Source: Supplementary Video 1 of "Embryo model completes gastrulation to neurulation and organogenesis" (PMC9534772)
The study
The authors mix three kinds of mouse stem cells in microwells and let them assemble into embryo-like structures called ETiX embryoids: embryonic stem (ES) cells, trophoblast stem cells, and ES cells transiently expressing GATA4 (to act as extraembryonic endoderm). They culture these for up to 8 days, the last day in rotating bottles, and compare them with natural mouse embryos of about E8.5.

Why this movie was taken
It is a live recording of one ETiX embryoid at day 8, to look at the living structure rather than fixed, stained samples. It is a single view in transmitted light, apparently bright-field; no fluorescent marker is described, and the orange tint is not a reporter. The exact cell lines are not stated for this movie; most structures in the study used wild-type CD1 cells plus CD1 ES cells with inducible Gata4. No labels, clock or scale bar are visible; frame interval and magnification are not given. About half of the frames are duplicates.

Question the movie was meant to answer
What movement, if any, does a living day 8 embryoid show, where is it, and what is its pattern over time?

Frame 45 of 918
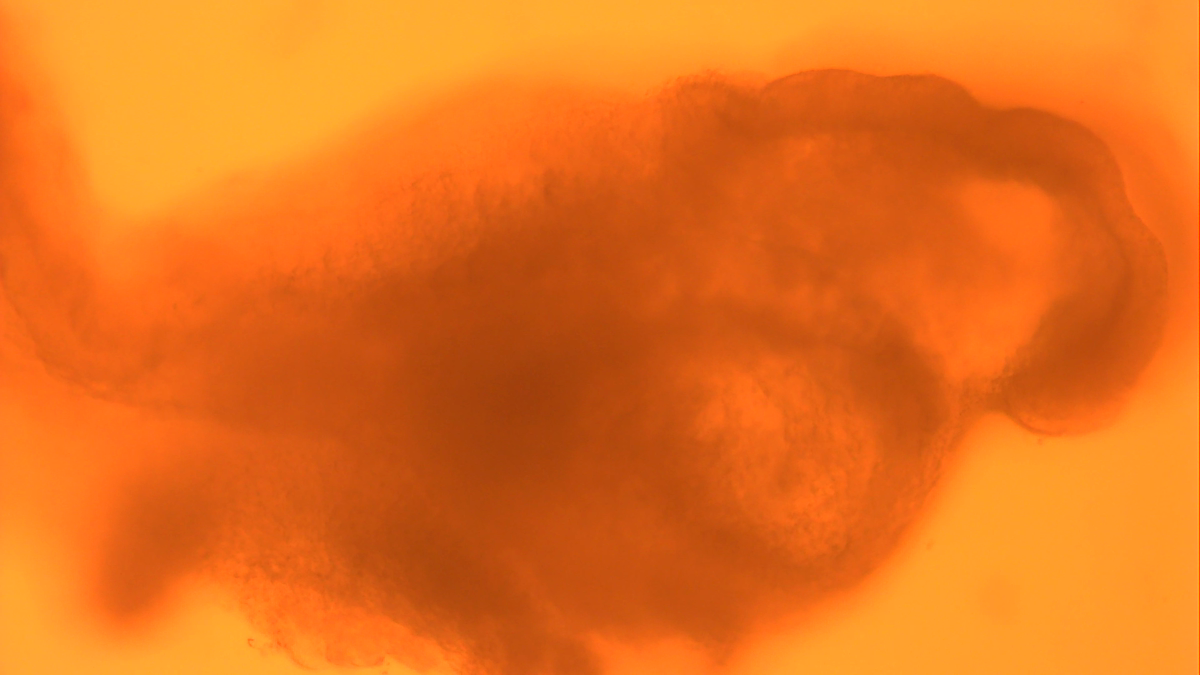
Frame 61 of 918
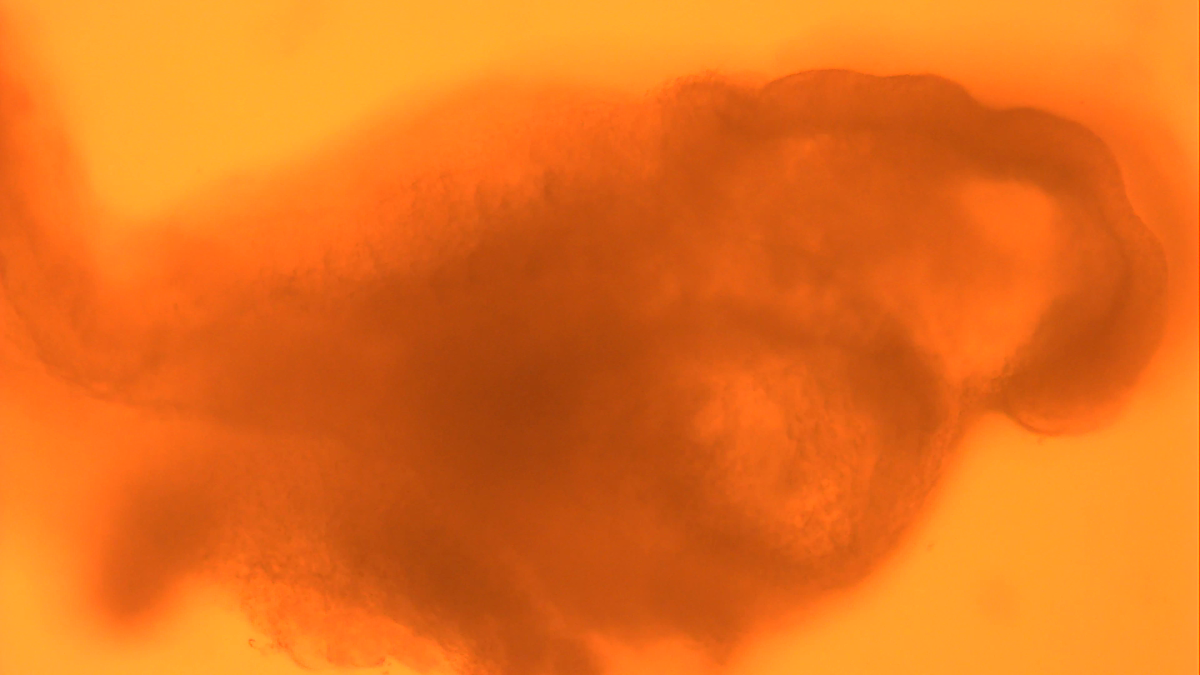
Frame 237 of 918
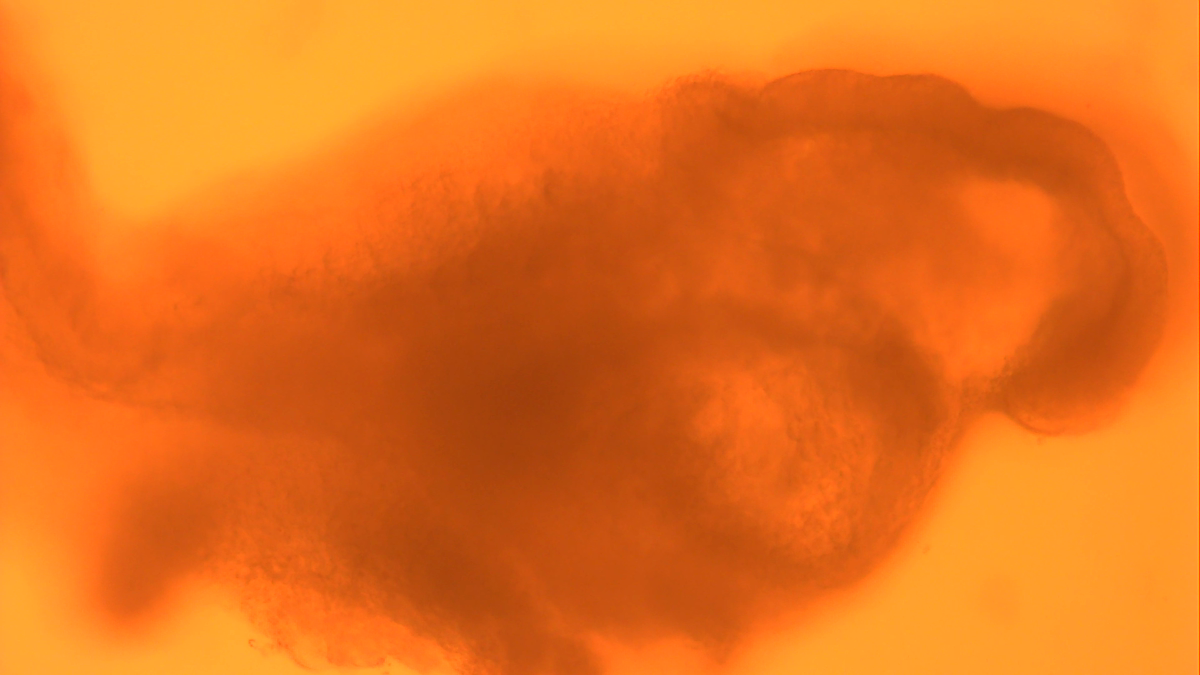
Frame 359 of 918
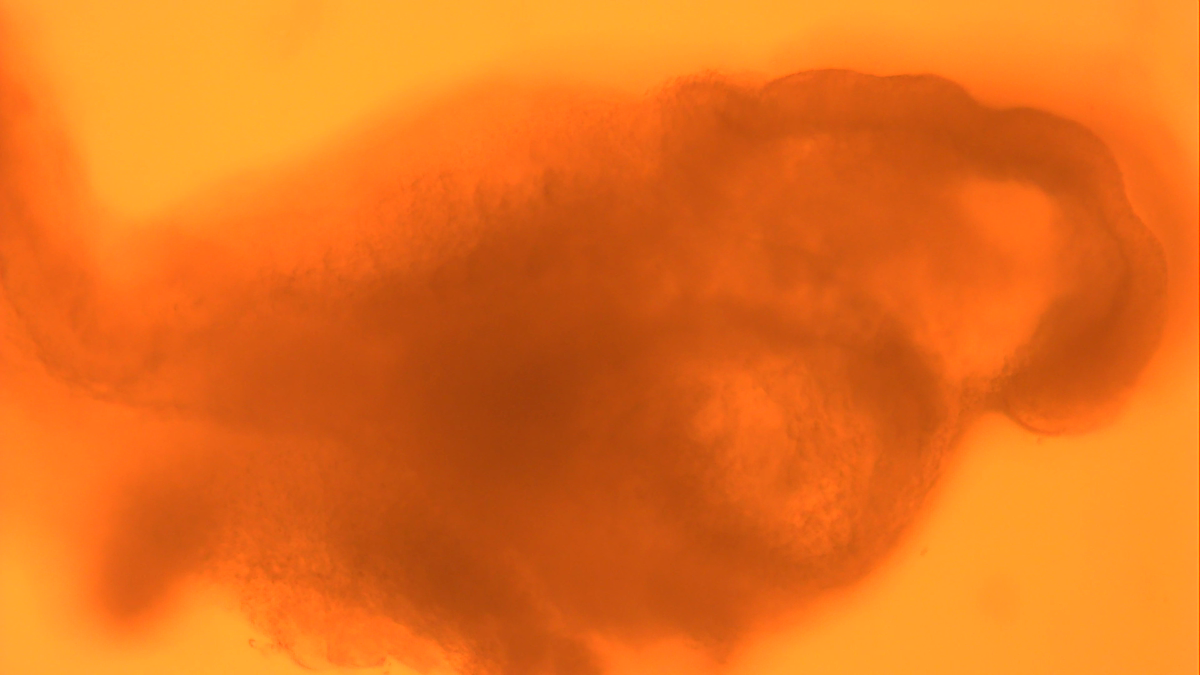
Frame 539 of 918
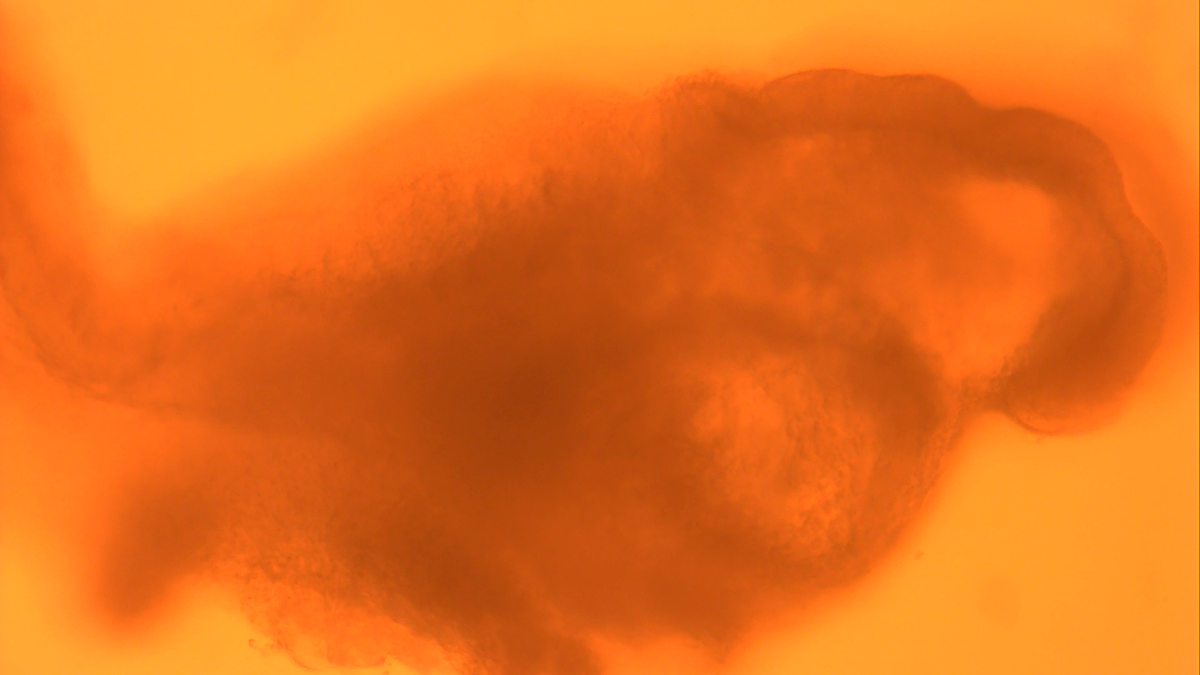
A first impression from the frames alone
A tissue assembled from stem cells beats spontaneously, with long silent rests. Frames and notes: the granular lining deforms and fully returns 15 times, about every 60 frames. The kymograph shows 15 matching faint stripes at the trunk-side border. The tissue is displaced for only about a sixth of each cycle and is still for some 40 frames between beats, with no smaller movement and no lasting change in resting form. Head and trunk show no rhythm of their own. Inference: position, reversibility and fast onset make early myocardium driven by one dominant pacemaker the best explanation. No marker proves cardiac identity, and the real rate is unknown.

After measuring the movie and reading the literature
Stem-cell embryo model's heart beats with rests
In this one movie a small heart-like pouch in a structure built from mouse stem cells squeezes 15 times and goes still between squeezes, which is the beating heart the authors themselves reported.

What could not be tested comes first. This clip has no cardiac marker, calcium signal, drug test or clock, and the paper offers no non-beating control movie. Cardiac identity of this very structure, its pacemaker and its true rate are therefore inferred.

The movement is real. A rounded chamber under the head folds deforms and recovers in 15 of 15 events, and each is found again with a template made from the other beats. They come every 60 file frames with 4.7% variation and nearly equal size. Blank background follows only 2 of 15 and head top 1 of 15, so shake, focus or compression is not the source.

The reader's timing holds. A beat fills 18% of the cycle at half height, although relaxation has a tail and displacement exceeds 10% for 27%. The chamber is within 5% of rest for 66% of the cycle, about 40 of 60 file frames; I had earlier put this nearer half, which was wrong. None of 14 rests contains a second event; the largest excursion is 4.4% of a beat. Flickers below about 10% would escape the test.

The rest of the body is not motionless. Trunk, pharynx region, head front and yolk-sac-like tissue move with all 15 beats, at about half the chamber's displacement or less. Most start slightly later, as towing predicts, but the yolk-sac-like tissue starts later in only 8 of 15, so delay does not prove towing there. No region shows a rhythm of its own.

Beating early myocardium is by far the best explanation. One dominant pacemaker fits the single regular rhythm but is untested. The one other movie, a different embryoid, also beats: 29 onsets, 2% variation, with shorter rests. So long rests are seen in one of two movies, in frames only.

The source already contains the finding. The caption says 'beating heart', the text places the beating structure below the brain region, and 87% of structures beat. The proposed stains were done in sibling embryoids, with heart transcripts as well. Another laboratory's day 8 model beats too.

Only the timing is unprinted. Rests between beats are ordinary: natural hearts start near 30 beats per minute and reach about 60, and later embryonic hearts contract faster than they relax. Observation and interpretation hold; novelty is close to nil.

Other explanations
(1) Stage, focus or codec artefact: <1%. Blank background follows 2 of 15 beats and head top 1 of 15, against 15 of 15 in the chamber; movement is local. (2) Looped or spliced clip: <1%; intervals vary 28.8-33.8 kept frames. (3) Non-cardiac contraction (yolk sac or amnion): about 2%. For it: yolk-sac-like tissue starts with the chamber. Against: about half the displacement, and the authors place MYH2/GATA4 in the beating region. (4) Slowed, cooled or immature pacemaker making unusually long rests: cannot be separated without a clock. If 30 unique frames per second is assumed (stated nowhere), about 60 per minute here and 90 in Video 2; early natural hearts go from 30 to 60, E9.25 hearts 1.5-2 Hz. (5) Travelling wave: not established. Wall leads chamber in about 10 of 15 beats by a median 0.16 kept frame, below sampling.

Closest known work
PMC9534772 (opened; source, nearest): same movie, same claim, and the marker stains the reader proposed, in sibling embryoids; differs only in giving no timing numbers. PMC9439721 (opened): day 8 sEmbryos with beating heart and circulation; different stem-cell recipe, no timing in the passages read. PMC9833437 (opened): review restating beating hearts in ETiX and EiTiX embryoids. PMC5059139 (opened): natural mouse hearts start near 30 bpm and reach about 60. PMC4285868 (opened): bright-field beat-rate measurement in natural embryos. PMC7403774 (opened): E9.25 hearts, contraction faster than relaxation. Left as new: only the timing numbers in frames.

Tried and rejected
My own earlier statement that the quiet stretch is nearer half the cycle was wrong: 66% is at or below 5%. My earlier statement that the far trunk shows no reliable movement was wrong: 15 of 15 with a held-out template; the first peak count missed it. Extra beats: 0 of 14 rests. Beat width against preceding interval: none (rho -0.29, p=0.31). Beat width lengthening: rho 0.54, p=0.04, weak, one of several tests, not claimed. Slowing: not significant. Wave across chamber: not resolved. The a check injection used a frame inside a beat and is invalid; replaced by a check.

